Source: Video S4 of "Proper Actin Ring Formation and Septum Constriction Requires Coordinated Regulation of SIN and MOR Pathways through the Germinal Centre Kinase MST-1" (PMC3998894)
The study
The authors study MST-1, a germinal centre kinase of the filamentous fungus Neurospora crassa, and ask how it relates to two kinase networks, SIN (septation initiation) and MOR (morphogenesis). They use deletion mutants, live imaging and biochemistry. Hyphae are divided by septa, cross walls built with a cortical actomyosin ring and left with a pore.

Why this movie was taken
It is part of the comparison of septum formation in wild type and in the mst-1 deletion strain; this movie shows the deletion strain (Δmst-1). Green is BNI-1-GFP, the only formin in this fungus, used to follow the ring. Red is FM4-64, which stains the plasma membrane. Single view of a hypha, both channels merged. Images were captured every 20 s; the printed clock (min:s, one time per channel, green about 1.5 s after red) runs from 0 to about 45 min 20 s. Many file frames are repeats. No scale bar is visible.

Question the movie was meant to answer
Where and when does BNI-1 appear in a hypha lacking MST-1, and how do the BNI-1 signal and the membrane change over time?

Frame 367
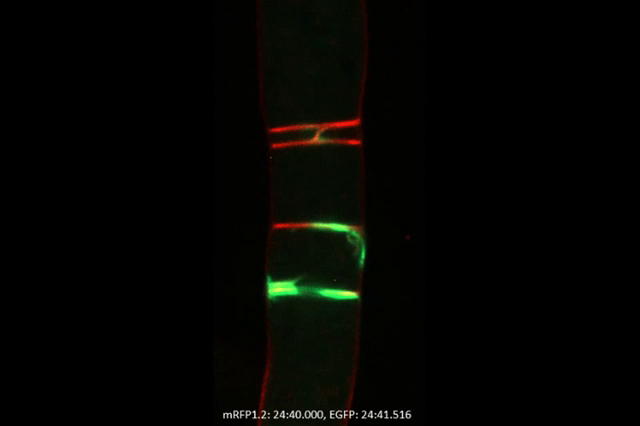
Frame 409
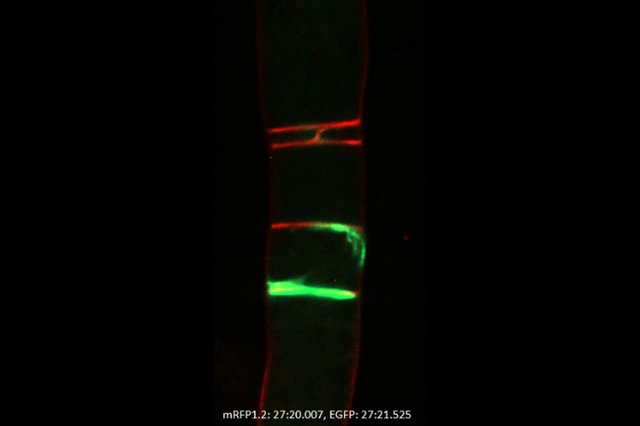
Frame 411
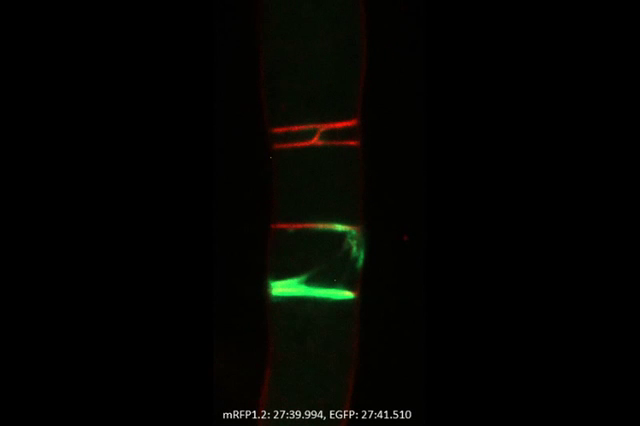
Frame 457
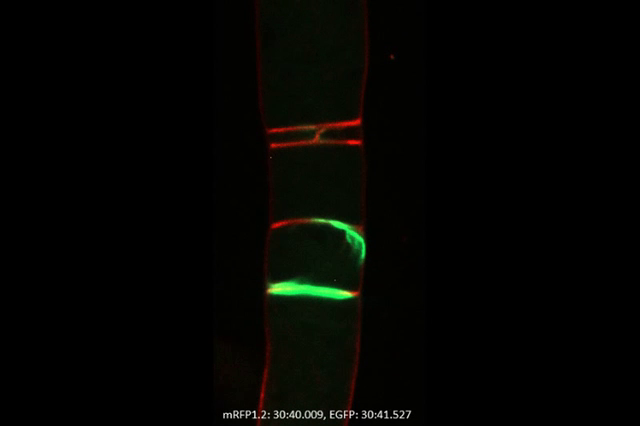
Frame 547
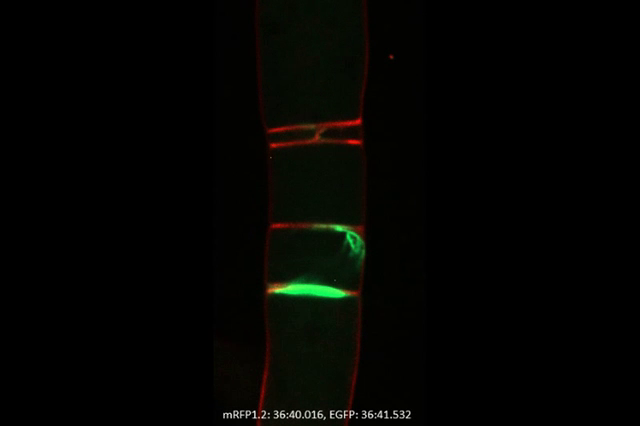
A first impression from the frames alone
One completed septum bows abruptly and recovers while its neighbours stay in place. Seen: the third septum is flat just before 30:40, arched away from the fourth septum at 30:40 and 31:00, and flat again by about 31:20. The fourth and second septa show no comparable bowing. Inference: a transient pressure difference could bend a flexible plate with a small or plugged pore. However, higher pressure in the compartment below should also push on the fourth septum, and lower pressure above should pull on the second, so selective bending implies that the third is more compliant or experiences a local mechanical load. The third septum is also the one carrying the stray actomyosin array. This could be a view of septal mechanics and pore gating in live hyphae.

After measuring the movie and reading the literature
A fungal cross wall bulges briefly, then flattens
In one mutant fungal filament, one of four cross walls bulged once by about 5% of its width and was flat again within about 40 seconds while its neighbours hardly moved; a brief pressure difference is the simplest explanation, but pressure was not measured.

The cause was not tested: nothing here reports pressure, flow or pore state, and no perturbation was made. What is seen is one event, in 1 of 4 septa of one Δmst-1 hypha.

At clock 30:40 the third septum (S3) is arched away from the fourth; at 31:00 it is partly relaxed and at 31:20 flat. The peak is 4.6 px in membrane dye and about 5 px in BNI-1-GFP taken 1.5 s later, on a 93 px span. The edges stay anchored and the dome is centred on the hyphal axis. The fourth septum and BNI-1 fan move 0.3 px or less. The first and second septa shift up to 0.6 and 0.5 px the other way, at the edge of their jitter, and are back by 31:00 while S3 is still bowed. Image jumps at frames 367 and 411 change the whole hypha; the bow changes S3 alone, so focus is an unlikely cause, although there is no z-stack.

S3 was not always flat before. It bowed about 3 px in the same direction as it closed, then slowly flattened. One septum in Video S1, a complementing MST-1-GFP strain, also bows once its gap closes. This is clear in 2 of 5 septa watched, not in the other three. It fits a thin plate that begins to bear a pressure difference as its pore narrows. The nearest published result is a sealed Zymoseptoria septum bending towards a laser-ruptured cell (PMC5656841).

A brief pressure step is the best account (about 65%, inferred). Why only S3 responds is open. If S4 let flow through, S3 alone would bear the step and the reader's conclusion of extra compliance would not be needed. But S4's dark centre had filled in by 30:40, to the level it has at the end; saturated green confounds this. So greater compliance of S3 remains a fair reading. A pull by the fan is less likely: it is off-centre and does not move. A push by an unlabelled organelle cannot be excluded, as fits do not separate the load shapes.

The source passages returned by keyword and Figure 3 do not report the bow. Figures 1 and 2, the supplementary PDFs and part of the Methods were not opened before calls ran out.

What remains as possibly new is narrow: one spontaneous, reversible bow of one septum without a visible wound. Five movies were opened; only one could have shown another, over 7 minutes, and it did not.

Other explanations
1. S3 is more compliant than S4 and S2 under a similar pressure step (about 15% as the reason; also compatible with the pressure account): S4 looks closed in this plane and carries a thick BNI-1 band; stiffness not measured.
2. Local pull or release by the BNI-1 fan (about 8%): attached to S3, but off-centre, while the bow is centred and points away from it; fan moves 0.2-0.3 px with no intensity jump.
3. Focus or tilt change confined to S3 (about 6%): real jumps at 367 and 411 alter everything, the bow alters S3; no z-stack, so not fully excluded.
4. An unlabelled organelle pushing S3 (about 5%): a centred point load fits nearly as well.
5. Codec or splice artefact (under 1%): two time points, different amplitudes, both channels.

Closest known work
Nearest: PMC5656841 (opened at keyword passages), Zymoseptoria tritici: after laser rupture a membrane-marked septum bends towards the collapsed cell, read as a pressure gradient over a sealed pore (Fig 1e, Movie S4). Same: septum bending from a pressure difference (there caused by wounding, here inferred). Differs: here no visible wound, and recovery in about 40 s. Also opened at keywords: PMC2695808 (no match; abstract: septa differ in being open or closed), PMC5519613 (turgor and pore plugging after dissection), PMC4011870 (no match; Neurospora septum development), PMC8809332 (septa as bulkheads), PMC12069525 (turgor-driven streaming between compartments). Left as new: one spontaneous, reversible bow confined to one septum of an unwounded-looking hypha.

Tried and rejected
Focus, drift, codec and repeated-frame artefacts. A second jump in the movie: none as large in the cleaned trace. First sagitta trace contaminated by green bleed and neighbouring structures, replaced. First automatic sagitta in Video S1 gave no value while the gap was open, so straightness there is visual. Load-shape fits do not separate pressure from point load. Opposite movement of S1/S2: at the edge of jitter, not sustained.

